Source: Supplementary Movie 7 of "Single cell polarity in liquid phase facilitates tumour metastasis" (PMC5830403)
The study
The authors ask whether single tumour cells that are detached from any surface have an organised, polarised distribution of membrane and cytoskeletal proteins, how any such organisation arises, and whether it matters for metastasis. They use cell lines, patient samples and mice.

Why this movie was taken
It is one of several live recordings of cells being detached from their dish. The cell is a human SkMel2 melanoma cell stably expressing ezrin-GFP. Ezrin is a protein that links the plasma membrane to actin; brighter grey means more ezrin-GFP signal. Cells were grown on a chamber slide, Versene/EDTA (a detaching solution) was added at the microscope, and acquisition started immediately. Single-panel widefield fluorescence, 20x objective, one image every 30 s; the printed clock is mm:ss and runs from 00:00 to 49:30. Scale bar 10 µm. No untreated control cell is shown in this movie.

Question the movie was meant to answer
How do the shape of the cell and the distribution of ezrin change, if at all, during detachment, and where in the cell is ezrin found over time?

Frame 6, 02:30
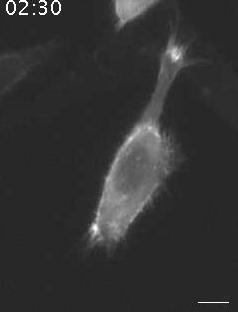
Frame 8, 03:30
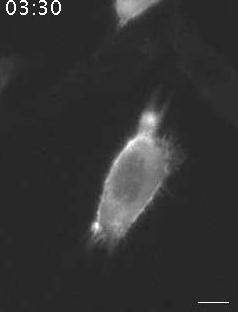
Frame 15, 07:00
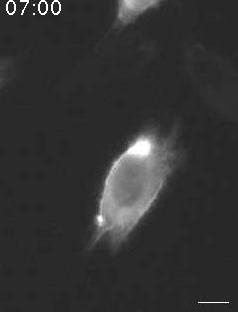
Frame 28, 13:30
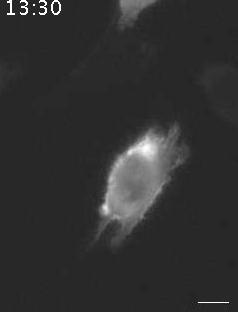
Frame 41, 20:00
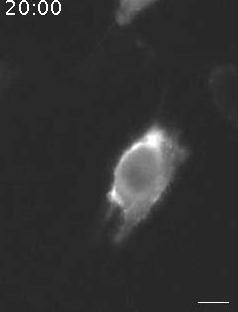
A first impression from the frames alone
The lasting ezrin pole forms where the longest adherent process collapses into the body. Seen: the foot of the process folds up, its bright tip travels into the body and docks by about 05:00, and the resulting cap stays the brightest ezrin-GFP site to 49:30. A smaller focus forms at the tail, which retracts in the same way. The cap appears while the body is still elongated, so asymmetry precedes rounding. Inference: the shape of the adherent cell may be inherited as the axis of the detached cell, with the largest retracted membrane store becoming the pole. Folded membrane alone could explain the brightness, and this is one still-tethered cell.

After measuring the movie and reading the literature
Ezrin pole forms where a cell process retracts
As this one melanoma cell lets go of its dish, its long arm collapses into the body and leaves a bright ezrin cap there, which the authors already report as a frequent way the pole is made.

Three things the finding needs cannot be tested here: whether process length decides the pole, whether ezrin exceeds membrane there, and whether the cap outlasts the last tether. This is one cell, with two processes, no membrane marker and a clipped signal.

What is seen is real. A spread melanoma cell loosened with EDTA pulls in an upper process of about 40-44 µm and a tail of about 23-30 µm. The upper tip reaches the body between 02:00 and 04:30, and docking-site signal rises by 26,000-62,000 units by 05:00, depending on disc size. The body is then still twice as long as wide. The process held about 97,000-111,000 units, enough to supply that gain, though saturation makes the gain a lower limit. The tail speaks against simple carry-in: it held at least 38,000 units, yet its focus held 22,000 at frame 5.

Two parts of the observation need correcting. The tail focus is brighter at 02:00-02:30, and later both sites approach the display ceiling, so 'brightest to the end' is not shown. Nor does the tail focus remain separate. It moves up the left flank, and the dip between the foci fills to 0.96-1.0 in frames 80-90, then reopens to 0.85-0.88. This broadly fits the authors' account of fusion, but the cortex brightens generally and clipping hides the end state. The abrupt spreading at frame 53 coincides with a loss of edge sharpness.

Of three detaching cells, two clearly form the pole at a retracting process (this one and Movie 5). In Movie 5 the spot brightens as rounding nears completion. Movie 8 is mixed: a bright flank strip exists at the start, an upper process collapses beside it, and the lower process retracts without a pole. The length rule is testable in neither.

The paper already says this: poles frequently arise from retracting protrusions, several spots fuse (citing this movie), a minority use a flank site, and the result is a 'memory' of the earlier polarised state. Fig. 2f shows it, Fig. 1 shows membrane folding, and Supplementary Fig. 1 adds nothing on detachment. A later review repeats the remnant idea.

What remains is an untested suggestion that the longest process wins, confounded with retraction order. Micropatterned processes, a membrane reference and unsaturated imaging would test it. The finding is real, already reported, and of low interest.

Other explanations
1. Folded membrane or thickness alone explains the brightness, with no ezrin enrichment: about 40% as main cause. For: signal budget; folded, membrane-rich finished poles. Against: DiI rim looks less focal than ezrin-GFP in the one panel, by eye only; late brightening in Movie 5. Needs an ezrin/membrane ratio; cannot be run.
2. Active ERM recruitment during retraction: about 50% as contributor. For: ezrin-reporter ratio studied at retraction in endothelial cells; pERM rises in detaching HeLa cells; late cortical rise here. Against: no need for it in the signal budget. Cannot be separated here.
3. Retraction order or process type, not length, decides the main focus: about 40%. The tail retracted first, the longer process later, so the two are confounded.
4. Focus, saturation or bleaching creates the cap: below 5% for its formation, which is continuous over frames 5-11; likely for the abrupt change at frame 53.
5. A flank site present before detachment: excluded here, since the docking site is dim in frame 1. In Movie 8 such a strip exists in frame 1, but the upper process collapses beside it over frames 5-11 while the bright patch grows from 221 to 722 px, so that cell may combine both routes. Its lower process retracts without a pole, which speaks against every process making one.

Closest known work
PMC5830403 (source; opened, read in part) is nearest: same cell, same claim of a pole from retracting protrusions, spot fusion and memory. Left as new: only the length rule, untested.
PMC6744547 (related review; opened): says suspended cells keep a pole as a remnant of a previous polarised state and rarely form one anew; no length rule in the parts read.
PMC10165398 (opened in passages): interphase HeLa cells rounding after Accutase or EDTA, with retraction fibres and cortical pERM; no single lasting pole in those passages.
PMC11378911 (opened in passages): Rho and ezrin reporter at protrusion-retraction transitions in attached endothelial cells; no detachment pole.
PMC7521479 (abstract only, not opened): interphase axis carried through mitotic rounding, a related memory idea.

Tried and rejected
First angular kymograph missed the protruding cap; replaced by a wider radial window that recovers it. 'Brightest to the end' rejected as unreadable. Frame-53 spreading set aside as probable focus or height change. 'Cap formation precedes rounding' not generalised: in Movie 5 the peak rises while aspect ratio falls from 1.62 to 1.29. My first draft called Movie 8 a clean exception with both ends retracting and no pole; withdrawn after a check, because the upper process collapses next to the bright strip. My first draft gave the docking gain as at least 56,000; that depends on disc size (26,000-62,000). Process lengths in Movie 5 not measurable. Movie 4 starts 3 h after detachment, so shows poles in floating cells but not their origin. Movie 6 is an amoeboid switch in collagen, an analogy only.

